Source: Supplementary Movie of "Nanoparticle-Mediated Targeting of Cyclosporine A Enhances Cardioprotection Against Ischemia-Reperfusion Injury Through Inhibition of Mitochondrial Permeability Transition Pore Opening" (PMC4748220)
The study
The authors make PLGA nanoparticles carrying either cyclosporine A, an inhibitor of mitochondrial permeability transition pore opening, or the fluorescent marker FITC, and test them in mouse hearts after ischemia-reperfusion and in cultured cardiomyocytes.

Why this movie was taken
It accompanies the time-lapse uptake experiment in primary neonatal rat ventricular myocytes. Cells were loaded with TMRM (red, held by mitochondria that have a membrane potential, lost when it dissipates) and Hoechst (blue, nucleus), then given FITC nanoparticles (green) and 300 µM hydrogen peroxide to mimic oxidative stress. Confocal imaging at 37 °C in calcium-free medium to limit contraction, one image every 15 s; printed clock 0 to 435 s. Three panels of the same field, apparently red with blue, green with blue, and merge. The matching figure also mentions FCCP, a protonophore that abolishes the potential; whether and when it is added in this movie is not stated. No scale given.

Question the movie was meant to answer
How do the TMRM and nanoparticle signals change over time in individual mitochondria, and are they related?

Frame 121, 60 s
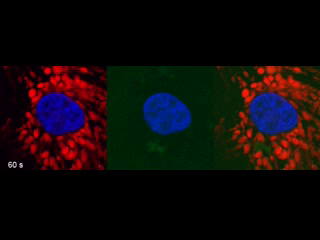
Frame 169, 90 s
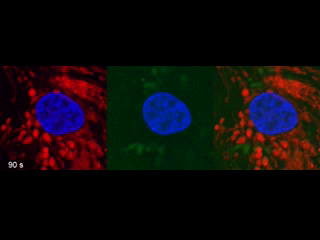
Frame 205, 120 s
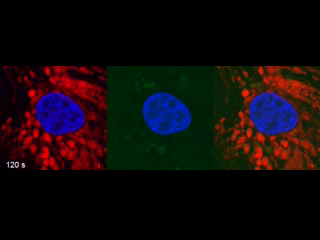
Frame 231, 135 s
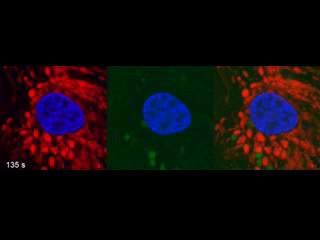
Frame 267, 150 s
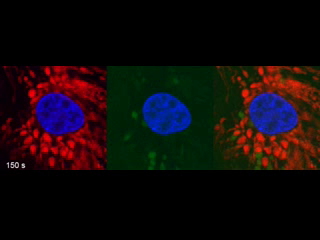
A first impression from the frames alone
The two signals do not follow one fixed curve: a slow FITC-channel rise lies on top of the reversible part. Seen: at 60 s almost empty mitochondria carry only a faint FITC-channel patch. At 375 to 420 s mitochondria that still hold some TMRM carry a stronger signal, and by 255 to 270 s the signal had already crept up in charged ones. Inference: if TMRM masking of a fixed FITC content were the only cause, equal TMRM would give equal FITC signal. This history dependence requires something that accumulates, either FITC itself or growing flavoprotein oxidation. The slow part is the better candidate for real uptake.

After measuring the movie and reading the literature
Green mitochondrial signal drifts up alongside its blinking
In one stressed heart cell the green signal meant to show nanoparticles follows each mitochondrion's loss and recovery of charge, but it also creeps up over minutes even at the same charge-dye reading, by about as much in mitochondria that never emptied as in those that did; what causes the creep is untested.

What cannot be tested comes first: there is no recording without particles or without TMRM, no second movie, and the final FCCP frame is out of focus. The cause of the green signal is therefore inferred, not shown.

What is seen is clear. In this peroxide-treated heart cell mitochondria lose TMRM singly or in groups, recover, and later fade together. Green rises when TMRM falls and drops when it returns. The first reader claimed that green also depends on history, and it does: in 40 of 40 mitochondria with comparable TMRM early and at 210-285 s, green was higher later, and in 27 of 27 at intermediate TMRM. It holds in all four quadrants. Cytoplasm, nucleus and cell-free background changed by under three units to 420 s while mitochondria rose 27. Drift, movement and compression do not explain it.

The first reader's comparison of emptied mitochondria is only half right. Those that opened by 105 s were dimmer than at the end in 7 of 7, but those that opened from 120 s on were dimmer in only 2 of 6. The paper's own two traces disagree in the same way. A steadily growing store of particles would have lifted both groups; a ceiling that rises for two minutes and then stops fits better, although counts are small and early accumulation could do the same.

The slow part also shows no detectable step when a mitochondrion opens: across 12 openings the change relative to mitochondria that never emptied was +0.4, 7 positive and 5 not (p=0.85), ranging from -7 to +7.5. Large deposits per opening are unlikely; small ones are not excluded.

'Equal red' need not be equal charge. Red over the nucleus tripled, although about 40% of that may be veil, since the cell-free corner rose too. TMRM plus nuclear red fits as well as TMRM plus time, but the ratio alone does not, and matched-ratio bins are mixed. This weakens the need for an accumulator without removing it.

My preferred account, about 45%, is an endogenous mitochondrial green signal such as oxidised flavoprotein, which is known to rise with FCCP in brain, in cells where depolarisation tracks matrix oxidation. FITC falling at FCCP in both published traces fits it poorly. Leaked or delivered FITC (25%) is kept alive by the fixed-cell and fraction data; TMRM masking is about 20%.

The paper plots the raised baseline in two mitochondria but reports only an inverse relation and separation on recovery. New here are the count, the endpoint reversal and the missing step. The same recording without particles, then without TMRM, would decide.

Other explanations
(a) Masking (energy transfer or absorption) by TMRM, with red not proportional to dye. For: TMRM plus nuclear red fits as well as TMRM plus time (R2 0.828 vs 0.829). Against: linear fits favour time (0.80 vs 0.77); mitochondrion/cytosol ratio alone fits worse (0.60) than TMRM alone (0.68); matched-ratio bins are mixed: 1.8-2.2 later higher 7/7, 1.4-1.8 12/17 (p=0.19), 1.0-1.4 only 3/10 (p=0.05), and against 360-420 s 6/6 and 8/11. FITC falls at FCCP in both published traces. About 20%.
(b) Slow accumulation of FITC, free or in particles (first reader's preference). For: early-opening endpoints later exceeded 7/7; cells carry FITC at 30 min. Against: no cytoplasmic rise, no ratchet in 12 events, later-opening endpoints exceeded in only 2/6. About 25%, mostly as free dye; intact particles moving in and out within 15 s below 5%.
(c) Light-induced oxidation from repeated scanning: untested; about 5% as a sole cause.
(d) Display, codec, drift or focus before 435 s: about 5%.

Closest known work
Nearest for the data: PMC4748220 (opened): same cell, inverse relation reported, offset visible in 2 mitochondria but not remarked. Left as new: its count (40/40 at matched TMRM), the reversal of the endpoint comparison, and the absence of a detectable ratchet per opening.
Nearest for the mechanism: PMC9852550 (opened): neonatal rat myocytes, TMRM oscillations tracking matrix glutathione oxidation, slow cytosolic glutathione oxidation in some experiments before sustained depolarisation; ischaemia-reperfusion, redox sensors, no particles, not flavoprotein.
PMC6125806 (opened): green flavoprotein +23% with FCCP, -35% with cyanide, brain cortex in vivo.
PMC3587568 (opened): TMRM partly quenched in mitochondria, unquenched on release; neurons.
PMC8399891 (opened): rhodamine 123 leaking from PLGA particles stains mitochondria; different dye and cells.
PMC2813265 (not opened): model of ROS-driven collapse and oscillation.

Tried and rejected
Background drift, movement before 435 s, codec ramp of the 60 s patch, single TMRM curve, mitochondrion/cytosol ratio as sole variable, a large ratchet per opening, lateral blur from perinuclear mitochondria as source of nuclear red (axial blur not excluded). Withdrawn from my first version: the movie's FCCP frame as evidence against masking (defocused), and a firm early ceiling (4/6 events only). Searches found no direct report of TMRM masking of FITC or cardiac flavoprotein transients.

